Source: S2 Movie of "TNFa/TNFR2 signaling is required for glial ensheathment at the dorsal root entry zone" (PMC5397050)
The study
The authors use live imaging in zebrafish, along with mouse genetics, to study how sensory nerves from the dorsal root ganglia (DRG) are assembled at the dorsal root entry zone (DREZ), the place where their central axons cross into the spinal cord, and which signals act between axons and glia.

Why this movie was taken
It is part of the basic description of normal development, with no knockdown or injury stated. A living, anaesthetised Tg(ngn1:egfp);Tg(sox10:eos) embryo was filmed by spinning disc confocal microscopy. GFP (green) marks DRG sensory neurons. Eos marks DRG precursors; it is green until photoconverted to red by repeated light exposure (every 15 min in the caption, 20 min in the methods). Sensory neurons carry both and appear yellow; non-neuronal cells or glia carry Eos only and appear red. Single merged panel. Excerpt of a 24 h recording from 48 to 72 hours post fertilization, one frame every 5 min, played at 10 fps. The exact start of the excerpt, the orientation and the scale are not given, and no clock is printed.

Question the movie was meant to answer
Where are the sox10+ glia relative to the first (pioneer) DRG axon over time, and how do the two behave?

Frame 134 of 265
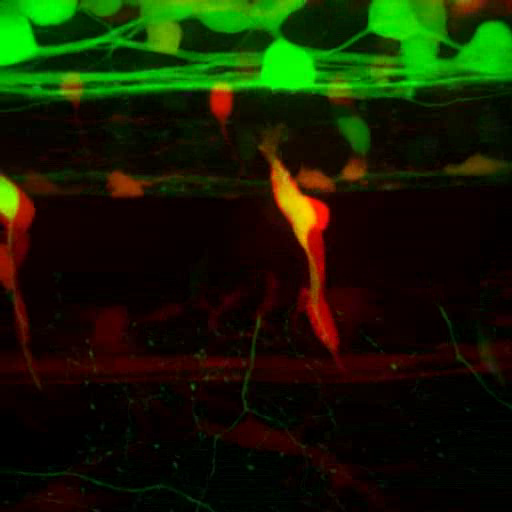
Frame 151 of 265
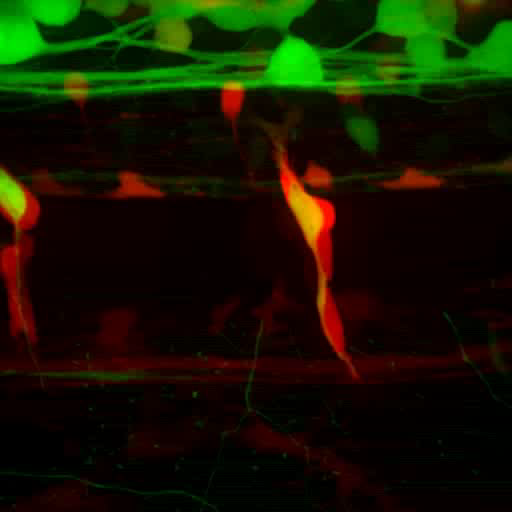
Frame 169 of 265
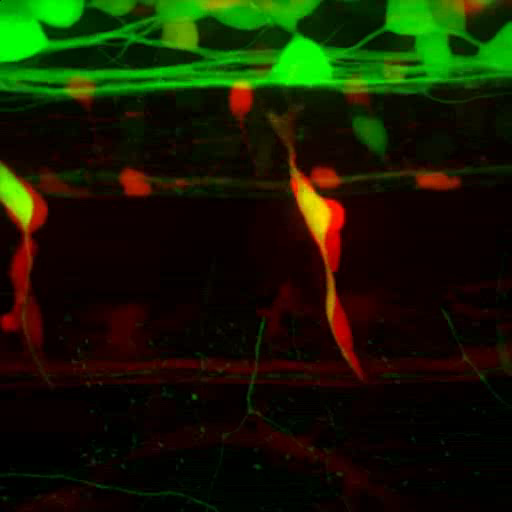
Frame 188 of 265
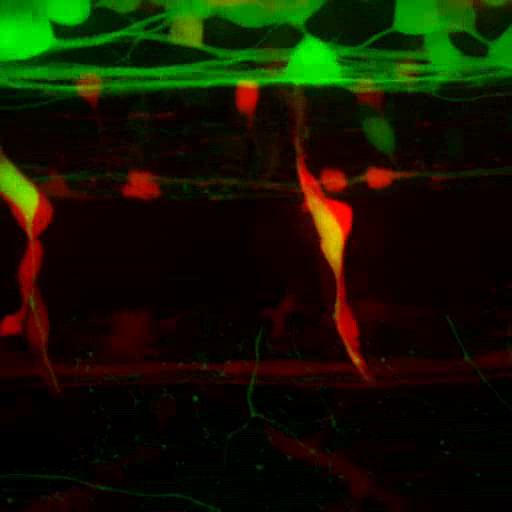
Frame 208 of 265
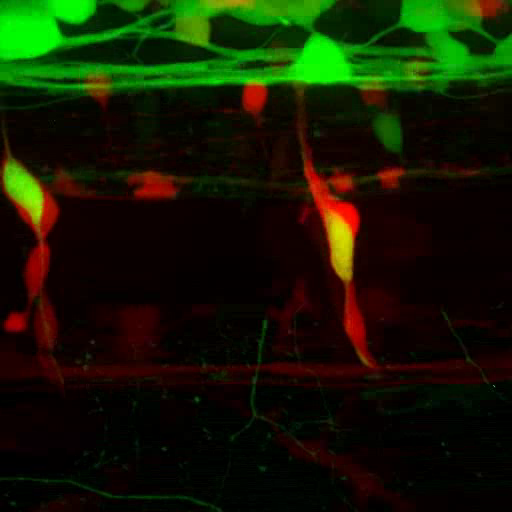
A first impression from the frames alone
A GFP-rich swelling in the peripheral process precedes the ventral movement of the soma, like the leading dilation of nucleokinesis. Seen: from about frame 136-144 a thick GFP-weighted segment forms in the peripheral process below the soma, and it persists to about 174. From about 174 the soma moves ventrally and lengthens toward it. By 188-204 the separate swelling is no longer distinct and the soma occupies more ventral ground with a blunter base. Established: some migrating neurons form a swelling in the leading process before the nucleus and soma follow. Inference: the soma may move actively by cytoskeletal pulling along the peripheral process, rather than being pushed by glia. The swelling appears before the soma moves and before the axon's broad contact with the tract.

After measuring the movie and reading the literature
Nerve-fibre bulge precedes one sensory neuron's downward shift
In one young zebrafish sensory neuron, the fibre heading towards the skin bulged for over two hours, then the bulge shrank as the cell body slid towards it and material of a neighbouring glial cell shifted the other way; whether the bulge drove the move cannot be told from this movie.

What is missing comes first: no nucleus, centrosome or cytoskeleton is labelled, nothing is perturbed, and there is one event. The cause cannot be decided.

The swelling is real. In green alone, the peripheral process carries a spindle-shaped thickening between the soma and the distal glial cell. In frames 145-174 it stays at y 300 +/- 5 px after drift correction, with 0.35 of the soma's maximal cross-sectional GFP against 0.08 in the neck, in 30 of 30 frames. Nothing is saturated and no frames repeat. It starts earlier than the first reader thought: irregular thickenings appear from about frames 115-130, while the process is still lengthening.

The soma then moves. Its speed changes at about frame 168-173, from 0.14 to 1.19 px per frame, carrying it about 38 px, half to two thirds of its length, by frame 200. The neighbouring DRG neuron has a thin process (0.03-0.09 of soma signal), and its soma stays within about 5 px, though the image edge cuts it. So swelling and translocation go together in 1 neuron and are both absent in 2, counting S1.

The analogy with nucleokinesis is weaker than the order suggests. The swelling halves between frames 174 and 176, when the soma's edge is still about 40 px above it, and its remnant lies further distally. The soma edge is still near 284 px in frames 215-235. In cerebellar granule neurons the dilation adjoins the soma, takes in the Golgi and recurs. Against any simple link, beads or nodes elsewhere, in S1 at frames 71-83 and in the left neuron at 184-190, came without soma movement; none was as large or lasting.

Something else coincides. As the soma goes ventral, red-only material beside it goes dorsal (222 to 200 px), while the distal glial cell stays put; red dorsal of the soma first rises about frame 145, before the move. The measure includes the neuron's own Eos. Whether the neuron pulls or glia push is untested.

The passages read in the source paper treat the dorsal growth cone and glia, and Fig 2 is cropped above the peripheral process. Searches of open papers found dilations in migrating CNS neurons and a swelling central growth cone in zebrafish DRG neurons, but not this in a DRG peripheral process.

Verdict: a sound observation in one neuron, with a corrected onset and an unsettled cause; the dilation reading has about 25%. Next: nuclear and centrosomal labels in many DRG.

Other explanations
1. Cytoplasmic dilation of nucleokinesis (first reader), about 25%. For: swelling first, in the process ahead of the soma; sharp (about 9-fold) acceleration; the soma tapers towards it; 2 of 2 neurons without a large swelling did not translocate. Against: it lies about one soma length (55-60 px) below the soma edge and lasts about 2.4 h before a single move; it shrinks and shifts distally before the soma gets there; no repeated cycles seen; no organelle marker.
2. Glia push or displace the soma, about 17%. For: red-only material moves dorsally over the same frames, and red dorsal of the soma first rises at about frame 145, before the soma moves. Against: the glial cell is beside rather than clearly above the soma at the onset; the red measure includes neuronal Eos; exchange of place does not say which moves which.
3. Drift, exposure, projection or missing Eos cover, about 3%. Against: drift-corrected, unsaturated, in green alone, 30 of 30 frames, neighbour static. Frame-to-frame flicker exists (e.g. frame 170), so values are normalised to the soma.
4. Another cell or passing GFP+ process overlapping in projection, about 5%. It looks continuous with the process in the frames viewed, but z is lost.

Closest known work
Nearest opened: PMC4289176 (by keyword). In cerebellar granule neurons the proximal leading process widens and takes in the Golgi before somal translocation. Same: swelling first, soma later. Differs: next to the soma, repeated cycles, organelle markers, CNS neuron. What is left as new: one instance of this order of events in a DRG neuron's peripheral process, without mechanism.
PMC6362287 (opened by keyword): zebrafish DRG pioneer axons whose central growth cone swells at DREZ entry. Same cell type; differs: central tip, no soma translocation in the passages read.
PMC3438120 (opened by keyword): time-lapse of zebrafish DRG neuron addition; no somal sliding in the passages read.
Abstract openings only: PMC11790904 (tension in the leading process induces somal translocation), PMC4245908 (axophilic GnRH neuron migration), PMC2131750 (boundary caps restrain motor neuron somata).
Older reports of zebrafish DRG neurons leaving the ganglion ventrally are remembered but not found by search: only a lead.

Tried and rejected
Measurements against or failing to support a reading: (a) the left neuron had a transient bead at frames 184-190 (peak/median 4.6 and 3.1, but only 0.08-0.09 of soma signal) with no soma movement; it is cut by the image edge until about frame 200, so its centroid is weaker evidence than its lower edge (218-227 px). (b) S1 nodes at frames 71-83 (peak/median 2.3-2.7) without soma movement, corrected y about 421-425. (c) The peak/median index did not separate the main swelling from taper or sparse signal (1.3-3.4 in frames 142-172, up to 4.1 later in a thin process), so swelling against neck, normalised to the soma, was used. (d) Mass balance was too affected by flicker to say whether swelling material entered the soma. (e) The glial 'bulge' row jumped between 185 and 210 px and was not used. (f) The constant red outline was judged by eye over frames 142-178 only, before most of the move, so a fixed glial sleeve is not claimed.
Rejected methods: first kymograph lost the neuron by horizontal drift, replaced by a soma-anchored trace; S1 frame-1 offset unreliable and S1 width series partly failing, with a saturated soma.

